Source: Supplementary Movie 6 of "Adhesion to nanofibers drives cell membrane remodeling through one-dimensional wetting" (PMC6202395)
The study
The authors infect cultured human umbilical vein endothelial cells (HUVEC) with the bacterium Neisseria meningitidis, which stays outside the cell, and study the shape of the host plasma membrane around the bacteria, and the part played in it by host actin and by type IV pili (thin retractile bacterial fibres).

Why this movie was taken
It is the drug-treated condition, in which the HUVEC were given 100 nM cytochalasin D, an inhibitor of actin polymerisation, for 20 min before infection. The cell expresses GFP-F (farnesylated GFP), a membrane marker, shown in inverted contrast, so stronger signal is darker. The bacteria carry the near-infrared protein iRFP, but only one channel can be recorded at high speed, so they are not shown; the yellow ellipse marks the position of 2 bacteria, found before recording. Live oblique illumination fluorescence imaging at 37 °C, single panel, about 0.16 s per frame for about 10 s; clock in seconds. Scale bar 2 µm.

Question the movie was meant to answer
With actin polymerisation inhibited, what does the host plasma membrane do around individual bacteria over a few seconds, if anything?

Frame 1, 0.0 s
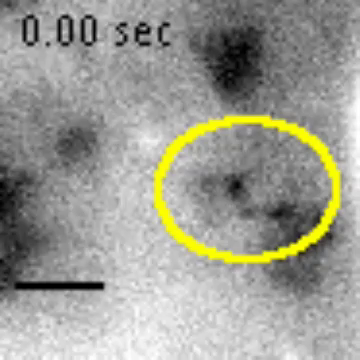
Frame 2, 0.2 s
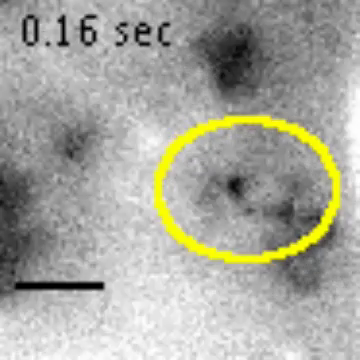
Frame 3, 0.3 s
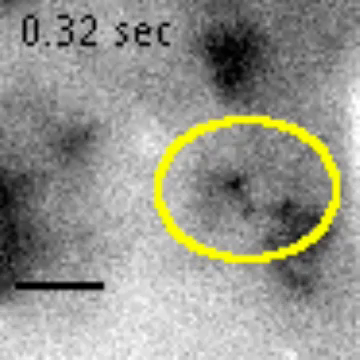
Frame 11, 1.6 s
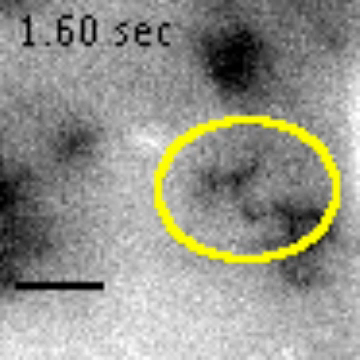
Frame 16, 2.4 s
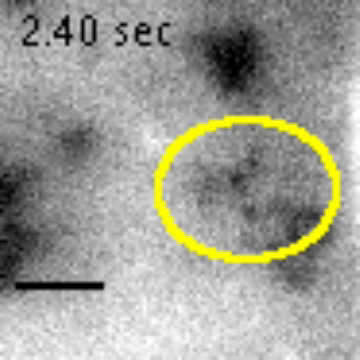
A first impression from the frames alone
Folding sites outlast the folds: collapsed protrusions re-form at nearly the same places without new actin. Seen: the inner protrusion is present from about 3.5 s, is gone at 5.8 s and returns by 6.2 to 6.4 s within about 0.1 to 0.15 µm. A fold on the far side of the gap appears at 3.5 to 4.0 s, 6.4 to 6.7 s and 7.4 to 8.2 s. A fold at the original focus is present at 0 s and again at 6.9 to 8.2 s. Established: cytochalasin D blocks barbed-end growth but may leave older filaments. Inference: something keeps a positional memory while the membrane flattens. It could be pili still attached to the membrane, receptor clusters, residual actin or the bacterium's rim. The background predicts that folds may or may not form, not that their sites persist.

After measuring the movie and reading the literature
Membrane folds blink; site memory not shown
In one actin-inhibited cell, small membrane folds around a bacterium really do vanish and return within a fraction of a second, but only 5 or 6 of 15 new folds rose at an emptied old site, about what chance would give.

Meningococci on an endothelial cell raise small membrane folds along their retractile pili. The first reader proposed that, in cytochalasin-treated cells, folds collapse and come back at the same spots, as if the site outlived the fold. The tests needed to name a cause (labelled pili, pilT bacteria in treated cells, longer recordings) cannot be run here, and the recurrence test that could be run did not support the claim.

The blinking is real. The inner fold stands well above noise from 3.4 to 5.6 s, is lost for two frames and is back at 6.08 s, 0.14 µm away. A neighbouring fold, an outside blob and image sharpness hold steady, so this is not focus or lamp flicker. A leaning fold would look the same as a collapsed one.

The 'same place' is weaker. The GFP-poor gap, the best marker of the bacterium, slides 0.51 µm. In its frame the two visits to the 'original focus' are about 0.3 µm apart, and the inner fold's second return is 0.26-0.3 µm off. The faint far-side fold does better, returning near its earlier position at 6.4 and 7.8 s before sliding away.

I counted new folds rising within 0.15 µm of an old one after the site was empty. At the main threshold there were 5 of 15 against 3.9 expected (p=0.35), or 6 of 15 against 3.7 in the gap frame (p=0.14). Against my reading, 13 of 14 settings lean above chance and two reach p<0.05, though neither survives a change of reference frame. In simulations with planted spots the test found full memory in 5 of 5 runs, 75% memory in 41 of 43, 50% in 32 of 43, but 25% in only 13 of 43. Strong memory is therefore unlikely and a weak bias is open.

Nor is it special to the drug. Untreated cells show similar turnover, 4 of 10 against 2.4 expected; around pilT bacteria, 7 of 11 folds last the whole movie. The treated condition rests on one movie.

The source paper reports the turnover, the shorter lifetimes under cytochalasin, the static pilT folds and the pilus scaffold; its CytoD micrographs are static. I found no recurrence map in it. A 2025 study likewise says retraction limits the tubes to a few seconds.

Verdict: real blinking, one of three examples refuted, no demonstrated site memory. Rapid turnover on a crowded rim is enough.

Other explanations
(a) Positional memory (attached pilus, receptor patch, residual actin): about 20%, as a weak bias only. For: the inner fold returns at 0.14 µm after about 0.3 s; the far-side fold returns near its earlier gap-frame position at 6.4 and 7.8 s. Against: the inner fold's second return is 0.26-0.3 µm off in the gap frame, the original focus about 0.3 µm off, and 9-10 of 15 new folds are not at old sites. Memory of about 75% or more would have been detected in 41 of 43 simulations. 'Without new actin' is untested: actin is not imaged and 100 nM cytochalasin may leave filaments.
(b) The same fold leaning or moving in z, never collapsing: not excluded, about 40% for the 0.3 s loss alone (judgement). A faint streak between (198,178) and (243,182) remains in frames 37-38. It can coexist with the best explanation.
(c) Whole-field focus or lamp flicker: under 5%; references are steady and site signals uncorrelated (all |r| at most 0.22).
(d) Noise: excluded for the inner fold; the far-side fold is above noise but near the detection limit.

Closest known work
PMC6202395 (opened; nearest, the source): same turnover, actin independence and pilus scaffold; it does not ask, in what I read, whether positions recur. 
PMC12647851 (opened, passages): says PilT retraction limits these tubes to a few seconds, and cytochalasin D or latrunculin B lengthens pilT-induced tubes; no site recurrence in passages read. 
PMC13458072 (opened, passages): actin network following the deformation; no recurrence in passages read. 
PMC3038865 (abstract opening only): actin and ezrin gather under pulled pilus-coated beads; a different question. 
Left as new: only the recurrence count, which is near chance. Searches 25-27, 33, 34, 37 found no paper on site reuse.

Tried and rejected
First gap tracker locked on the ellipse edge, replaced. Loose recurrence test (p=0.01 here, p<0.001 in Movie 5, p=0.0015 for 2 events in pilT Movie 7) set aside because it counts broken tracks of folds that never left. The strict 2-frame test omits the 5.8 s event, so looser versions that include it were run. Focus and lamp flicker rejected. No correction for the many settings. Not possible here: labelled pili, pilT or non-piliated bacteria in CytoD cells, longer recordings.

